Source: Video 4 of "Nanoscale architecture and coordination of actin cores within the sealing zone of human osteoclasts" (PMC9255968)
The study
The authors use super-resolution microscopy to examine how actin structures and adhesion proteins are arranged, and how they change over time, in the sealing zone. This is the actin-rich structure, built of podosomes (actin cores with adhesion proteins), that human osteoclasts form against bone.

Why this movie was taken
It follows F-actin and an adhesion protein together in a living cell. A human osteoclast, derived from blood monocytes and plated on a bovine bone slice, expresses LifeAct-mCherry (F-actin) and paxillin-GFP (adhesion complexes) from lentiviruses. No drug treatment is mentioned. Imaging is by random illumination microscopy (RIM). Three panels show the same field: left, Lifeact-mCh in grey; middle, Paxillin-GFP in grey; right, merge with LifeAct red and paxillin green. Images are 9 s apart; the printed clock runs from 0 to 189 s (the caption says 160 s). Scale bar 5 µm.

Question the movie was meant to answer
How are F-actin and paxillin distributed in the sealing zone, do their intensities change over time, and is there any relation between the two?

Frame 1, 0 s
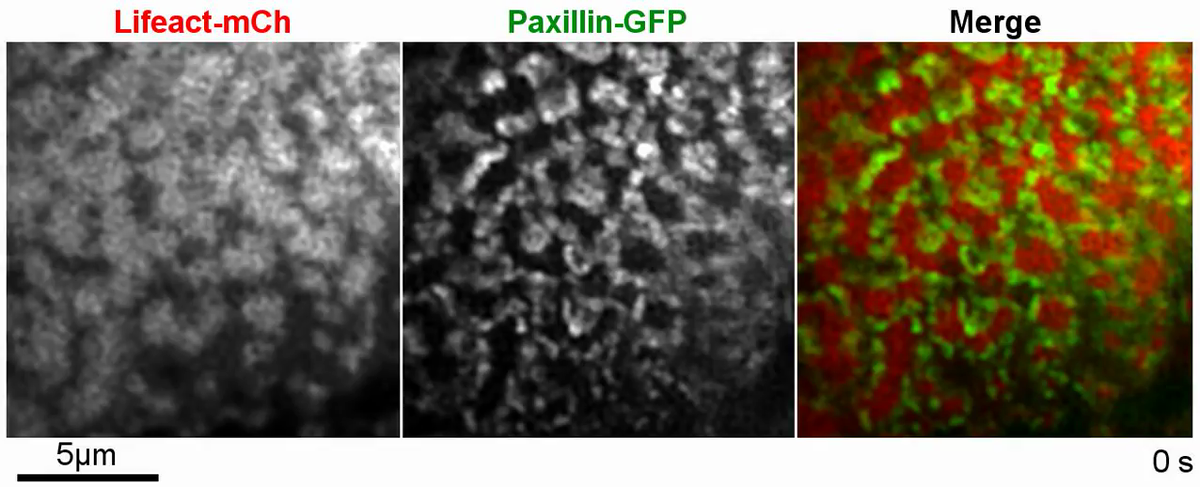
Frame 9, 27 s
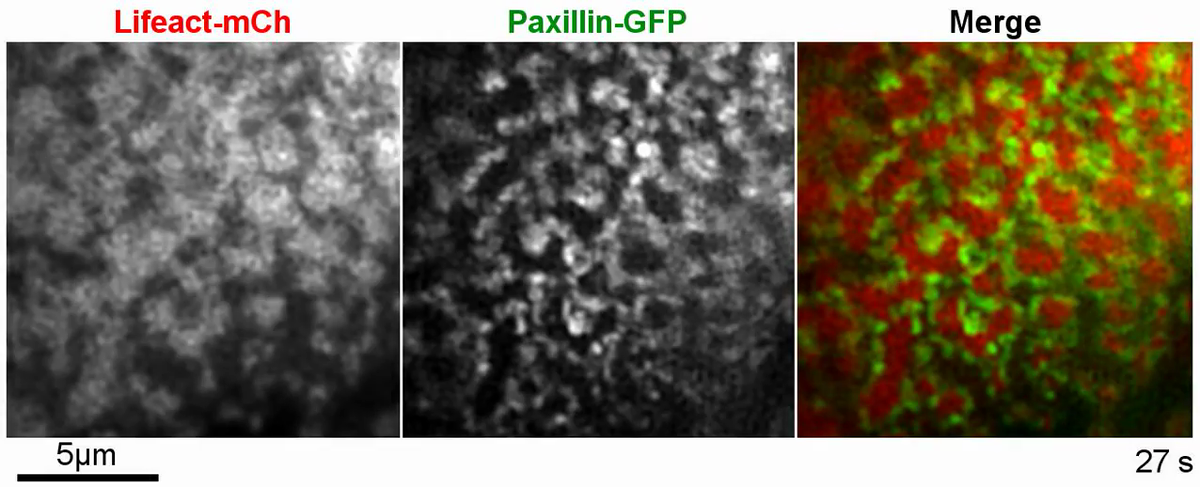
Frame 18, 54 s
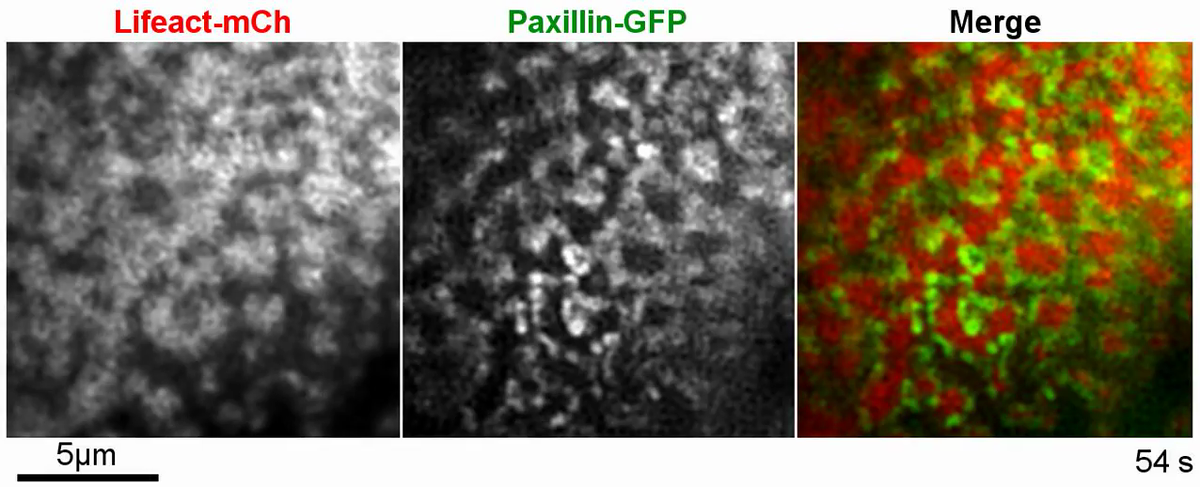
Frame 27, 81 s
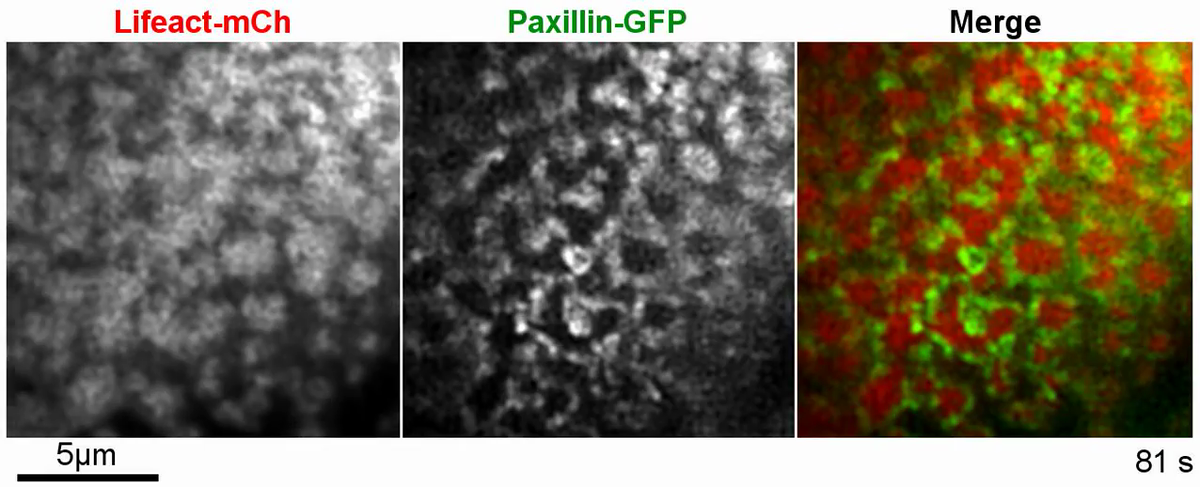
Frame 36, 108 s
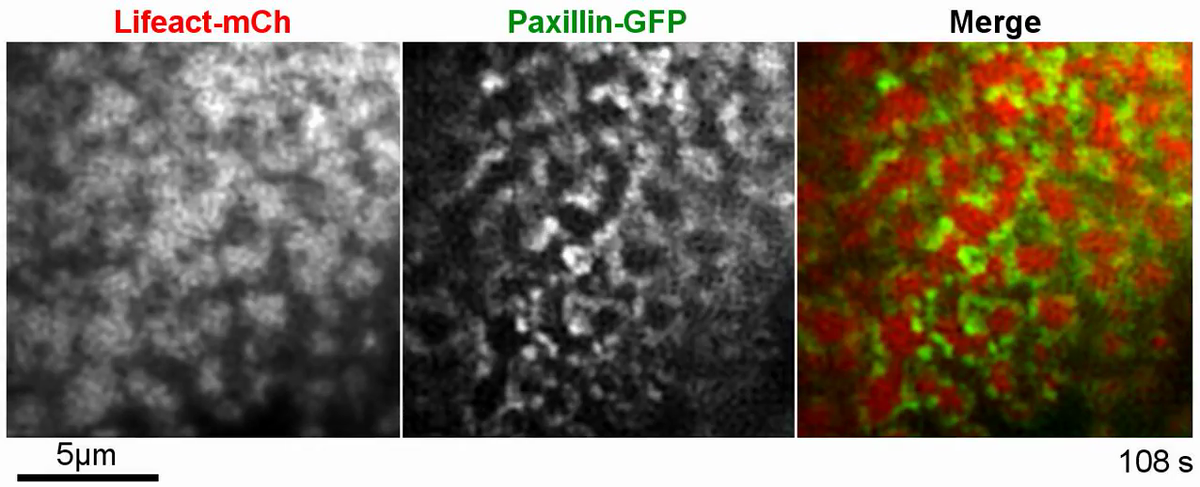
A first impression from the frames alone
A paxillin ring persists around an actin-poor centre, then fills in. Seen: an open paxillin loop closes by 27 s and thickens by 45-54 s while its centre stays poor in LifeAct and F-actin just outside it strengthens. Between 117 and 135 s the centre fills with paxillin, and the spot stays bright to the end. Known: a podosome normally has an actin core inside its adhesion ring. Inference: this may be an adhesion node that neighbouring cores share and load from outside, so the usual core-in-ring geometry is locally inverted. It could instead be a ring that outlived its core, or a core lying at another depth.

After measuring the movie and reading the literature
A small adhesion ring sits between actin cores
In one bone-bound human osteoclast, one sub-micron loop of the adhesion protein paxillin surrounds a spot poor in actin and fills in over three minutes; the likeliest but untested reading is that it lies in a gap between neighbouring actin cores and not around a core of its own.

What cannot be decided comes first. A z-stack, ablation of a neighbouring core and more cells would test the idea of an inverted podosome; none is available. Video 5, the only other movie with paxillin, gave one small ring, whose centre was not actin-poor (0 of 1).

A podosome normally has an actin core inside an adhesion ring. In Video 4 the first reader saw a paxillin loop with the reverse layout that later filled. That event is real, for one ring in one cell. The loop is ~0.7 µm across and its site is stable for 189 s. Its hole starts at 0.30 of ring brightness, is 0.38-0.51 from 18 to 108 s, 0.63 at 117 s and 0.83 at 135 s. In the first minute its centre is among the darkest 2% of positions in LifeAct. Outer F-actin rises by half in 54 s and paxillin by three quarters. Three corrections: closing is slight; filling is gradual; and the actin gap shallows as the hole fills, centre/outside LifeAct going from 0.57 to about 0.8.

What is it? At 44 large paxillin rings in the same movie, 84% of centres are actin-rich, so cores can be detected. At small rings 8 of 9 centres are darker than their surround, 5 of 9 clearly. That suggests a loop of the inter-core adhesion network round a gap, my preferred reading at about 50%. The counts are weak: small rings do not clearly differ from solid paxillin peaks (59% darker), most appear in 1-4 images, and mid-size rings split evenly.

Paxillin in the loop follows surrounding F-actin (detrended r=0.82), but 64 paxillin nodes do so too (mean 0.67), and the paper reports this local co-regulation. After 144 s outer actin falls while paxillin does not. At 12 actin-poor nodes centre and outer LifeAct predict paxillin about equally. 'Loaded from outside' is therefore untested. A thin or deeper core (one plane, 300 nm axial resolution) and a remnant ring remain possible.

The paper does not discuss the loop, though Fig. 5B shows it, dark-centred and unmarked, and its model places adhesions between islets. Adhesion shared among clustered podosomes (PMC1779809) and coupled actin-adhesion dynamics (PMC5062568) are known. What is left as new is one loop's filling: a modest new case of a known kind.

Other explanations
(a) A core at another depth or too thin to see (~20%). For: single plane; 300 nm axial and 100 nm lateral resolution, mean core radius 97 nm; LifeAct autocorrelation half-height ~10 px, 0.36 µm. Against: centre among the darkest ~2% of positions in the first minute while cores in large rings are visible. Not excluded.
(b) Remnant of a podosome whose core was lost before the movie (~15%). For: crest diameter ~0.7 µm is compatible with a macrophage podosome's paxillin ring (0.83 +/- 0.28 µm, PMC9329332). Against: paxillin rises ~75% over 45 s. Core loss before the first frame cannot be seen.
(c) Nascent podosome with adhesion first, actin later (~8%). For: the actin gap shallows late. Against: no actin maximum forms inside by 189 s, and paxillin fills the hole.
(d) Misregistration, drift, focus or reconstruction artefact (~7%): optimum at (0,0), no shift, stable sharpness. A local registration error of ~0.2 µm in one direction would remove the contrast, and local height changes could raise both channels together; neither is fully excluded.

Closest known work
Nearest: PMC9255968 (source, opened). Same movie, adhesion network bordering islets of cores, local co-fluctuation of paxillin and actin. Left as new: the description of one core-poor loop filling over ~2-3 min, in one cell.
PMC1779809 (opened, passages): osteoclast podosome clusters; paxillin 'largely shared by the cluster', isolated rings ~1 µm. Same: shared adhesion. Differs: fixed paxillin staining, and no hollow loop in the passages read.
PMC5062568 (opened, passages): dendritic-cell clusters; actin and vinculin/talin patterns move together and neighbours co-fluctuate. Differs: cell, protein, no core-less ring in the passages read.
PMC9329332 (opened, passages): macrophage paxillin ring 0.83 µm; size reference.
PMC5979552 (opened, passages): sealing-zone review; core/adhesion layout differs from the belt; reviews integrin clusters preceding cores on RGD lipid.
PMC5550915 (opened, paxillin passages): paxillin in the zipper-like structure; not the same event.

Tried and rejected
Global misregistration (optimum at 0,0); drift; blur as the cause of filling; sliding-window sharing of frames. 'Bright paxillin is always this actin-poor': rejected for the target (-0.3 vs median -0.02 over 300 solid peaks) but not clearly for the small-ring group (8 of 9 vs 59%). Sharp size rule: not supported, mid-size rings split evenly. Directional loading: not separable. Replication in Video 5: failed. Literature searches for core-less or persistent podosome rings gave no exact match in titles and openings; weak evidence of absence.

